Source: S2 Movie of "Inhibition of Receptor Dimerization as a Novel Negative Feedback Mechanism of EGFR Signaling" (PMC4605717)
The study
The authors use raster image correlation spectroscopy (RICS), which derives diffusion coefficients from raster-scanned images, to follow the epidermal growth factor receptor (EGFR) in living CHO-K1 cells, which have no EGFR of their own.

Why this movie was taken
It shows the image data and a processing step used before the RICS calculation. A cell expressing wild-type EGFR tagged with eGFP is scanned at its basal plasma membrane about 10 min after EGF (0.17 µM) was added, at about 25°C. Three panels show the same region: original frame (left), moving average of 10 consecutive frames (middle), and the image after subtracting that moving average (right). The subtraction is meant to filter out immobile signal and compensate for slow cell movement. Colour is eGFP intensity, from blue (0) to red (75), not different markers. 50 frames, about 1.7 s apart; printed clock 642.42 to 723.76 s. By the stated settings (256 × 256 pixels of 50 nm) each panel is about 12.8 µm wide; no scale bar.

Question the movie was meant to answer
What signal is present in the original and averaged images after EGF, and what remains after the subtraction?

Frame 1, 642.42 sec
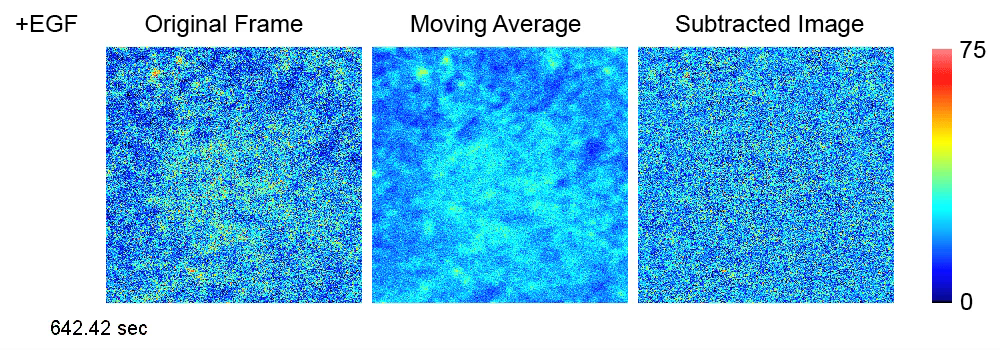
EGFR is a single-pass receptor tyrosine kinase that diffuses in the plasma membrane. In other work, EGF binding drives it into active, phosphorylated dimers and larger clusters, which recruit adaptors and are often captured by clathrin-coated pits and internalised; each step tends to slow or immobilise it. CHO-K1 cells lack their own EGFR, so the eGFP signal here reports only the introduced receptor, whether or not it has bound EGF. The experiment asks how the still-mobile receptors diffuse, which requires separating them from receptors held in place.

About 10 min into EGF exposure, the basal membrane still carries abundant EGFR. The ten-frame average, covering roughly 17 s, shows an uneven receptor layer, denser centrally, with darker patches where the membrane probably lifts from the glass or holds fewer receptors. A few bright puncta near one edge persist through the averaging, so they move little over that time; they could be receptor clusters, coated pits or endosomes just beneath the membrane.

Subtraction removes most of this lasting pattern, leaving nearly uniform grain with a faint trace at the brightest punctum. That grain mixes fluctuations from moving receptors with photon noise, and only their correlation, not this single frame, can separate the two.

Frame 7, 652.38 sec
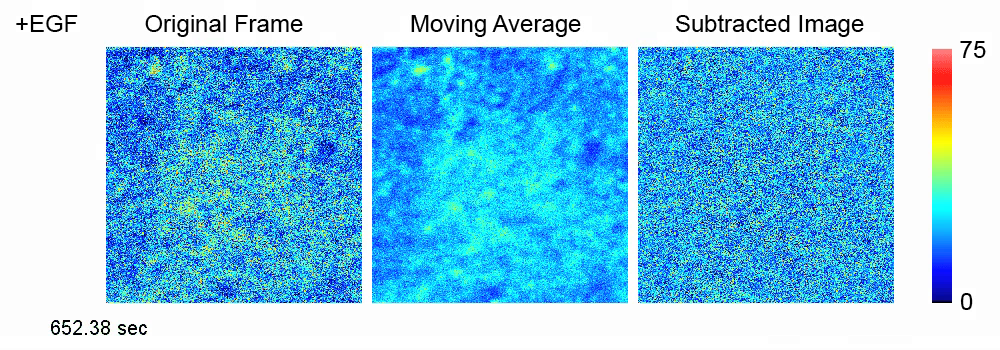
EGFR keeps the same broad arrangement over these 10 s, with a denser central region and the same receptor-poor patch to one side of it. Membrane EGFR in other cells typically diffuses at about 0.1 µm²/s, so a free receptor would travel roughly 2 µm in this time. The lasting pattern therefore probably reflects membrane contour and retained receptors, with mobile receptors exchanging through it. Successive averages share some frames, which exaggerates this stability.

The brightest punctum stays in place in the average, but its signal is not constant: the bright trace it left after subtraction gives way to a small dark one over the next two frames, then is no longer evident. It probably shifted slightly or moved out of focus, as a vesicle or coated pit might. Another punctum near the same edge becomes clearer, perhaps by gathering receptors or approaching the focal plane; internalisation cannot be inferred. Elsewhere, subtraction still leaves near-uniform grain.

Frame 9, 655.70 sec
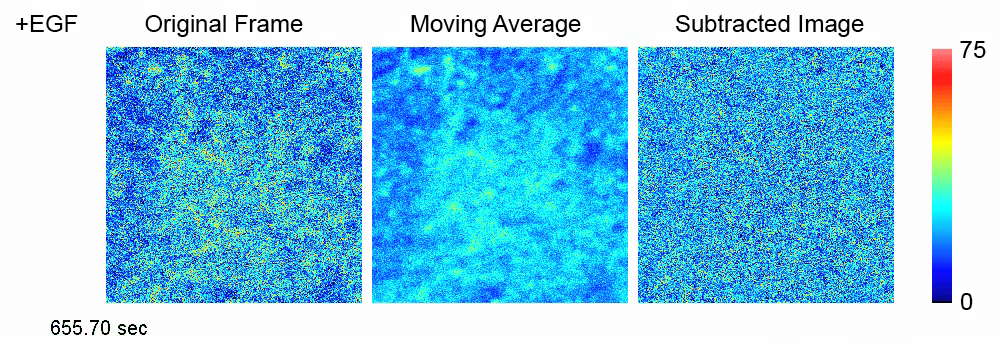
EGFR's arrangement did not visibly change over these 3.3 s. The denser centre, receptor-poor patches and brightest punctum keep their places in the average. A gap above the centre looks sharper in the latest single scan, but the average already held it, so receptors have not newly cleared from there.

The subtracted image stays finely grained, with no lasting trace of the punctum, as expected if receptors held there barely move within the averaging window. At the roughly 0.1 µm²/s mentioned earlier, a mobile receptor would cross a focal spot about 0.25 µm in radius in roughly 0.2 s, so it would usually leave between scans 1.7 s apart. Its motion must therefore be read from correlations between neighbouring pixels and lines within each scan. Clusters or coated pits that hold receptors for many seconds are largely subtracted, so the analysis favours the mobile fraction, with or without EGF bound.

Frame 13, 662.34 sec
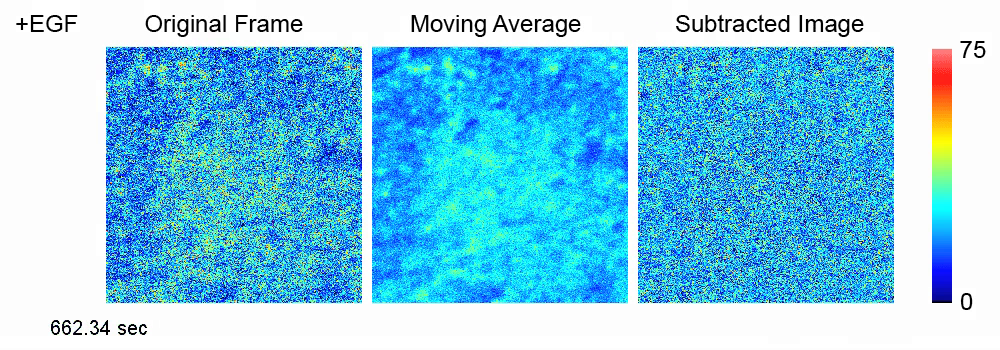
Small EGFR-rich puncta are changing over seconds, while the larger receptor layer holds steady. In the average, the single brightest punctum has given way to a short row of dimmer ones near the same edge, and the latest scan also shows separate spots there. Two faint puncta in the denser centre have weakened. The averages 6.6 s apart still share about six of ten frames, so the change is probably sharper than it looks. Receptor clusters, coated pits or endosomes could be shifting sideways, dispersing or leaving focus. In other cells coated pits last tens of seconds, so some turnover is expected, but no uptake can be seen here.

The gap above the centre and the receptor-poor patch to the side persist, which fits lasting membrane contour or exclusion of receptors.

Subtraction still leaves near-uniform grain, even where puncta changed. A moving average can follow such slow rearrangement, whereas one average of the whole movie would leave it behind as false slow fluctuations.

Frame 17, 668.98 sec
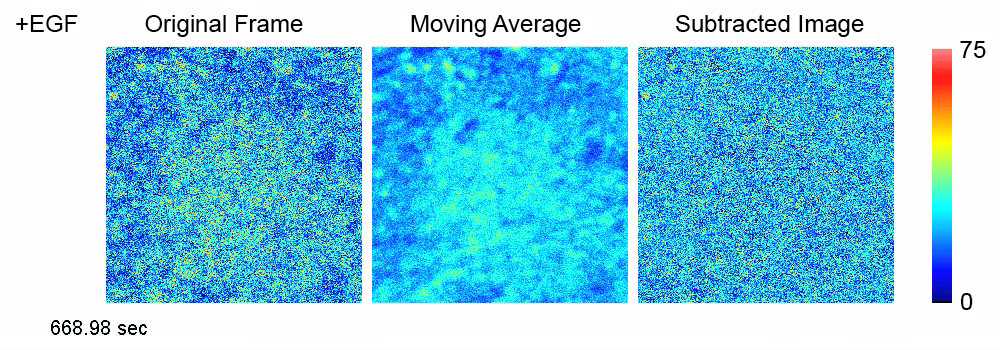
EGFR-rich structures now differ in how long they stay put. The row of puncta near one border of the scanned region persists and stands out more clearly in the average, with one punctum brightest, so these receptors are probably held in clusters, coated pits or docked endosomes rather than dispersing. Near the opposite border, spots already present have become a clearer short oblique streak, though overlapping averages make its timing uncertain.

A compact EGFR-rich spot has come in at the side margin. It sits at the very margin at 665.66 s, about 0.25 µm inside it in the next two scans, and survives subtraction because the average holds little signal there. In the latest scan another bright spot appears at the border beyond the row, cut off by it. Both are probably receptor-laden endosomes or large clusters entering the field; in other cells, EGF-bound EGFR reaches mobile endosomes within about 10 min. Subtraction therefore removes what stays, not everything clustered, and such movers could add a slow component to the correlation.

The broad receptor layer and its gaps did not visibly change.

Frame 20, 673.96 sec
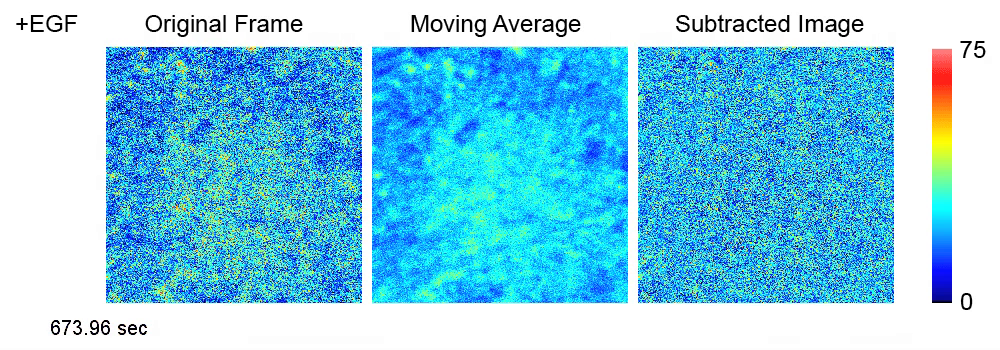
The compact EGFR-rich spot at the side margin behaves as a mobile structure. One scan later it has shifted inward by roughly 0.25 µm, still survives subtraction, and leaves a dark patch beside it at the margin, a place the average counts as occupied. In the following two scans the signal is back at the very margin, about 0.4 µm away, and fading, so either the structure turned back or a second one sits there. An endosome or large cluster remains the likeliest reading, but it lies too near the margin, for too few scans, to tell whether motors drive it.

By contrast, the row of puncta near one border stays in the average, although its brightest member has dimmed, and the oblique streak near the opposite border remains. The newcomer at the border beyond the row is also still there after three scans, so it has probably stopped or slowed rather than passed through. The broad layer and its gaps did not visibly change, and the remaining subtracted signal is again near-uniform grain.

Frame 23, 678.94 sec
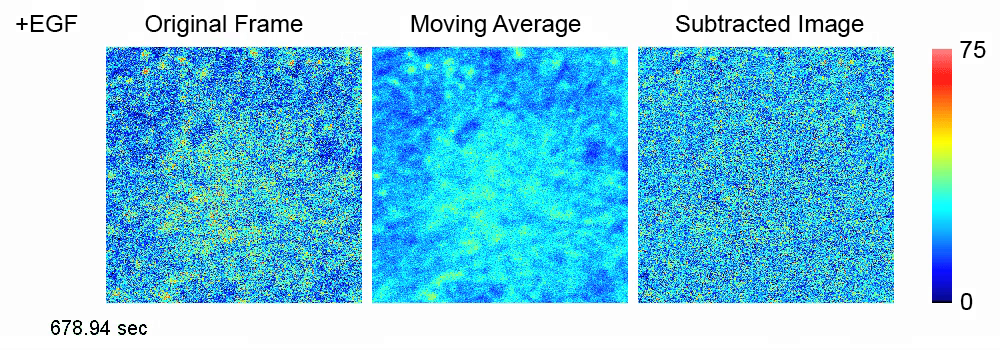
Most receptor-rich sites hold EGFR in place over these 5 s, while one moves into the field. The row of puncta near one border and the oblique streak near the opposite border both keep their places in the average. The row was already there at 662.34 s, ten scans ago, so the two averages no longer share frames and its persistence is real rather than a product of overlap. A freely diffusing receptor would travel roughly 2.5 µm in that time, so these receptors are probably retained in clusters, coated pits or docked endosomes. The sites could still exchange individual receptors, which this movie cannot show.

The EGFR-rich punctum that appeared at the border at 668.98 s has come about 0.25 µm inward and is now a complete spot. Its neighbours do not shift with it, so it moves on its own, probably as an endosome or a cluster being carried along. Two puncta along this border leave faint bright traces after subtraction, from small shifts or changes in focus. The broad layer and gaps hold, and subtraction still leaves nearly uniform grain.

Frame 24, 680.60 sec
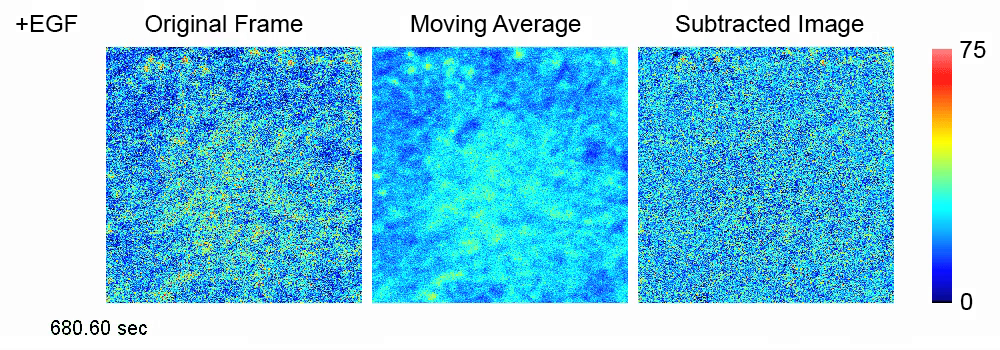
Some EGFR-rich puncta in the row near one edge are shifting or changing in brightness, although the average, which shares nine of its ten frames with the last one, still shows the row in place. After subtraction, two compact bright traces remain in this row and a third lies farther along the same edge. One has a dark patch roughly 0.5 µm away, as if receptors had left a site the average still counts as occupied. The pair could be one moving endosome or cluster, or two neighbours changing independently, and a single scan cannot decide.

Whole-cell drift is unlikely to explain this, because the oblique streak near the opposite edge leaves no matching bright-dark pair. Local jitter, endosome movement or small changes in membrane height are more likely. The row's persistence therefore means sites that stay receptor-rich, not that every punctum is rigidly anchored.

The broad receptor layer and its gaps did not visibly change.

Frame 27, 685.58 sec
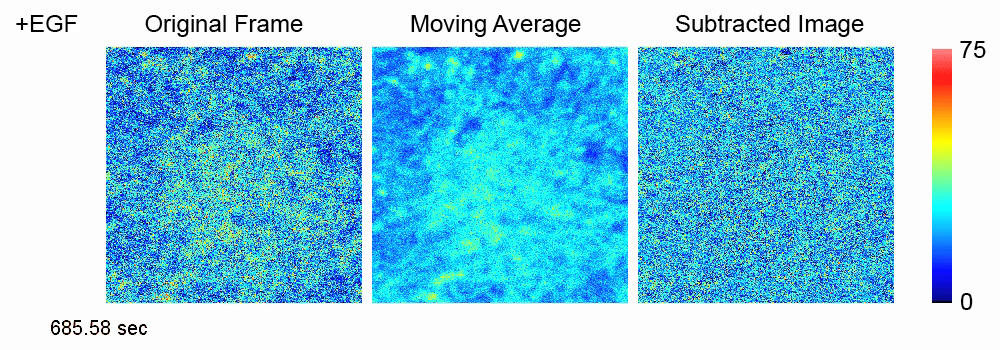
EGFR-rich sites near one border lose and regain their signal one by one, while most of the receptor pattern holds. The dark patch beside the row persists for a second scan after subtraction, then fades, because receptors reappear at that site in the latest scan. The bright spot roughly 0.5 µm from it weakens over the same scans. A cluster or endosome shuttling between two nearby positions would explain this, although two sites blinking in and out of focus independently would look alike.

In the latest scan, a small dark patch falls on the border side of the brightest averaged punctum along this border. This is the punctum that came in from the border, and the patch lies where it sat at 680.60 s; its centre is now a few tenths of a micrometre further on. It has therefore moved rather than lost its receptors, probably as an endosome or a mobile cluster.

The oblique streak, denser centre and receptor-poor gaps remain in the average, which still shares about seven of ten frames with the previous one. The rest of the subtracted image remains nearly uniform grain.

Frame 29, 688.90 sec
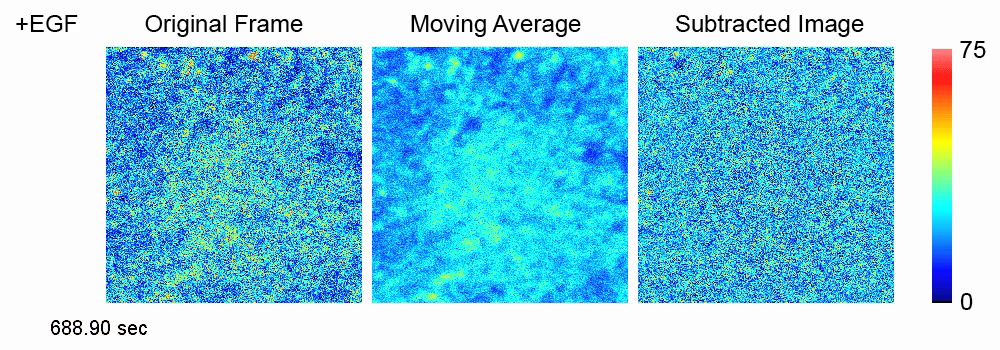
EGFR remains concentrated at its established sites, with small local changes over these 3.3 s. The site in the row that looked vacated at 680.60 s is receptor-rich again in all three scans and leaves a bright trace after subtraction. In the latest scan a dark patch lies about 0.5 µm deeper in the field, where a neighbouring punctum has dimmed. This second bright-dark pair, reversed from the first, suggests one cluster or endosome moving back and forth between two positions, though independent flicker of two sites cannot be excluded.

The small dark patch beside the brightest averaged punctum lasts one more scan, then is no longer clear, while the original holds a compact EGFR spot there. That punctum has stopped about 0.4 µm inside the border, so it may now be docked or tethered.

The oblique streak near the opposite border also persists. It was clear at 668.98 s, twelve scans ago, so its persistence, like the row's, is no longer explained by shared frames. The broad layer and gaps did not visibly change, and subtraction otherwise leaves near-uniform grain.

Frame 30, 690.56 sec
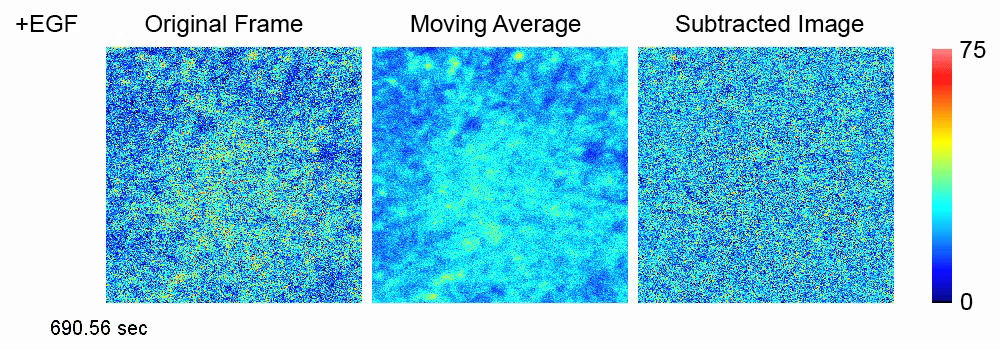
EGFR's arrangement did not visibly change over this single scan. The row of puncta, the oblique streak, the denser centre and the receptor-poor gaps keep their places in the average, though it shares nine of ten frames with the last.

The one local difference is at the end of the row, where the bright trace that had survived subtraction for three scans is no longer evident. The punctum there has dimmed in the original too, which fits a structure that comes and goes at this site better than a steady gain of receptors; a change in focus is also possible.

Subtraction flattens the mean pattern but not the size of the fluctuations: in both scans the grain is stronger over the receptor-dense centre than in the sparser region near the row. More fluorescent receptors should produce larger photon noise and larger number fluctuations, so this contrast alone does not indicate faster diffusion or clustering there.

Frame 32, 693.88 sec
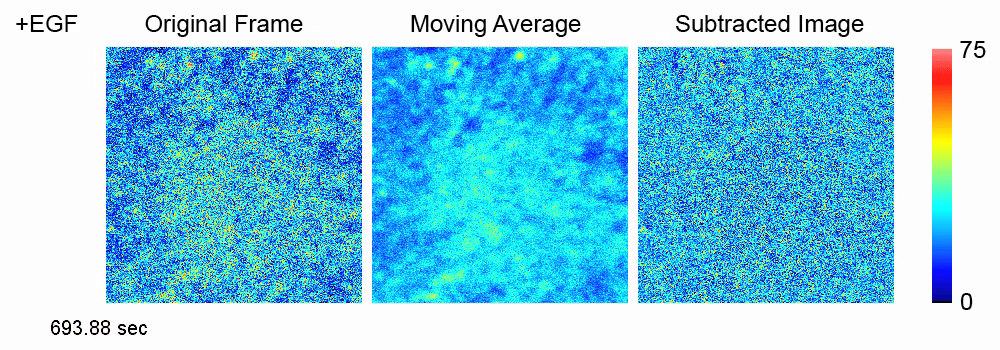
EGFR has left one site at the end of the row over these 3.3 s, while the rest of the pattern holds. The punctum that had refilled there by 685.58 s, and dimmed in the last note, drops to the level of the surrounding membrane in both new scans, with a weak dark residue after subtraction. A receptor-rich spot shows instead about 0.5 µm away, at the inner position. This repeats the earlier back-and-forth and strengthens the idea of a cluster or endosome moving between two places, although loss of focus at one site and gain at the other would look the same.

The other puncta in the row, the oblique streak, the denser centre and the receptor-poor gaps keep their places in the average, which still shares about eight of ten frames with the last. They can also be picked out in the single scans, so receptors are still concentrated there, probably in clusters, coated pits or docked endosomes. A tiny bright trace at the side margin appears only in the latest scan and could be noise or a passing receptor-rich structure. Elsewhere the grain reshuffles with each scan, as both photon noise and mobile receptors exchanging between scans would predict.

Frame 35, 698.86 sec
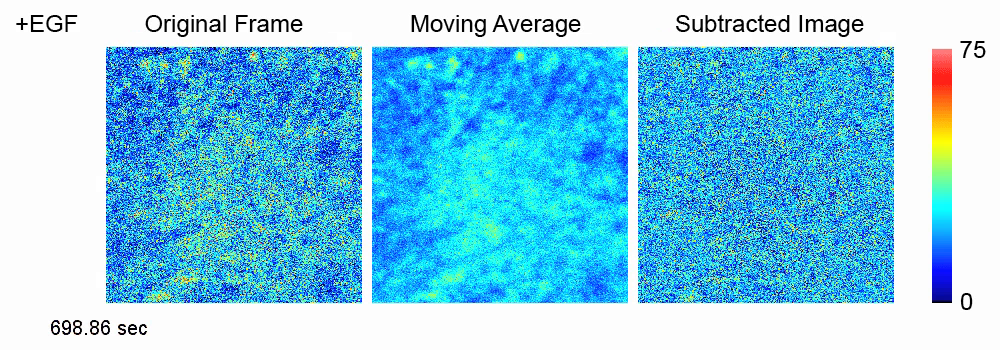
EGFR remains concentrated at the same sites, with small changes in the oblique streak. Its outer part has dimmed in the average, yet the latest scan shows compact receptor-rich spots along the streak, and the outer one leaves a faint bright trace after subtraction. Receptors have therefore not left for good; a retained cluster, pit or docked endosome probably wobbled or shifted in focus, though one scan cannot exclude photon noise or a brief gain of receptors.

The row of puncta, the denser centre and the receptor-poor gaps did not visibly change, in averages that share about seven of ten frames. The tiny side-margin trace of 693.88 s is gone by the next scan, so it gives no evidence for a moving endosome.

Subtraction otherwise still leaves near-uniform grain. Brighter grains in the centre reshuffle between scans without forming lasting puncta, so no new receptor clustering is evident there.

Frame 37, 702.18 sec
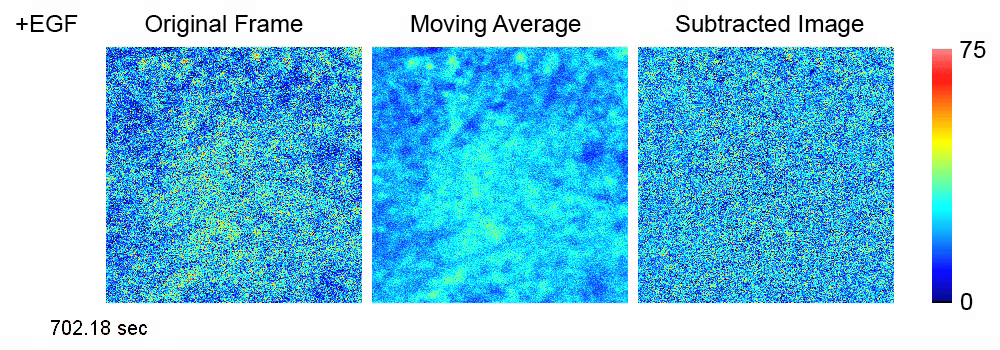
EGFR's broad arrangement did not visibly change over these 3.3 s. The row of puncta, the denser centre and the receptor-poor gaps keep their places, in averages that share about eight of ten frames.

The outer end of the oblique streak loses signal. The compact spot seen there at 698.86 s is gone by the next scan, along with its trace after subtraction, and the local signal falls by about a quarter over the two scans, while the middle of the streak keeps its brightness. A change confined to one end points to a retained cluster, pit or docked endosome dispersing, moving or leaving focus there, rather than to a change in height of the whole strip of membrane; two scans cannot show whether it is lasting.

Within the denser centre, one receptor-rich patch is visible in the last two scans and in the average. It leaves no clear lasting trace after subtraction, which fits local retention or membrane contour, with individual receptors perhaps still exchanging. My earlier description of reshuffling grains there missed this more stable patch.

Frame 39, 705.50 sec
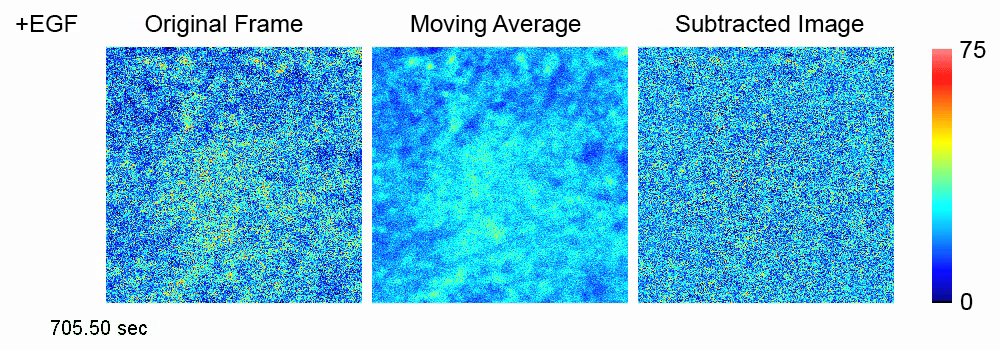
EGFR keeps its broad arrangement over these 3.3 s, while individual receptor-rich sites fluctuate and one moves. A punctum along the same side of the scanned region as the row left a small dark patch after subtraction at 702.18 s, which my last note missed; now the original shows a compact bright spot there with a faint bright trace. A retained cluster, pit or docked endosome moving slightly in position or focus would explain this dip and return better than receptors leaving and a new cluster assembling within two scans, although photon noise contributes.

The neighbouring punctum that came in from the border and then held still now lies about 0.25 µm further inward than at 702.18 s. It may have been released from a docking site or be carried along again, but two scans cannot yet separate this from jiggling.

Beside the gap above the denser centre, a compact patch of EGFR stands out in the latest scan, on a receptor-rich strip that the average also holds, so new clustering need not be involved.

The row and central patch persist, the oblique streak more faintly, and subtraction otherwise leaves near-uniform grain.

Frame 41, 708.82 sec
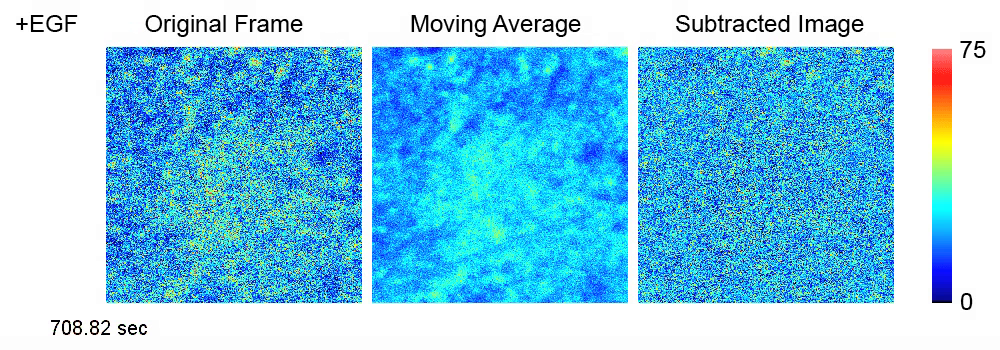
EGFR stays concentrated at its established sites over these 3.3 s, although one of them is on the move. Along the side of the scanned region that holds the row, the punctum that entered from the border is compact, dims and spreads in the next scan, then returns as a bright spot within about 0.1 to 0.2 µm, while its neighbour holds position. All three positions lie about 0.25 to 0.3 µm inward of where it was at 702.18 s. The average, which takes in scans on both sides of the current one, is drawn out here and brightest about 0.35 µm further inward; this offset is why the spot leaves a trace after subtraction. The site is therefore not simply flickering in place: a cluster or endosome being carried slowly inward fits better than a fixed one.

The compact EGFR patch beside the gap above the denser centre fades by the next scan, but the receptor-rich strip there remains. This supports the earlier reading of a lasting strip with brief fluctuations on it.

The denser centre and receptor-poor gaps persist in averages sharing about eight of ten frames, and subtraction otherwise leaves near-uniform grain.

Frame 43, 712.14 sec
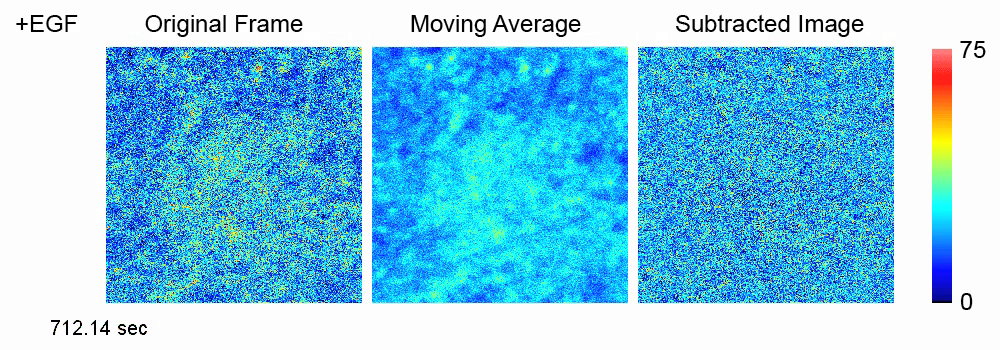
One EGFR-rich structure is moving inward across the basal membrane while its surroundings hold still. The brightest punctum in the row, which lay about 0.7 µm from the border at 708.82 s, advances in each of the next two scans, by roughly 0.35 µm in all. It is weaker on the way and compact again in the latest scan, where it coincides with the average and leaves no clear trace. It is now about 0.6 µm deeper than at 702.18 s. Its neighbour stays within about 0.1 µm, so drift of the whole cell is an unlikely cause. Successive steps in one direction fit an endosome, or a cluster coupled to the cytoskeleton, being carried along better than random jiggling about a tether, though nothing here labels a motor or actin, and photon noise blurs each position.

Within the denser centre, the receptor-rich patch recurs where the average holds it, supporting local retention or membrane contour. The receptor-poor gaps persist, and the oblique streak remains as a fainter, broader band, in averages sharing about eight of ten frames. Subtraction leaves near-uniform grain.

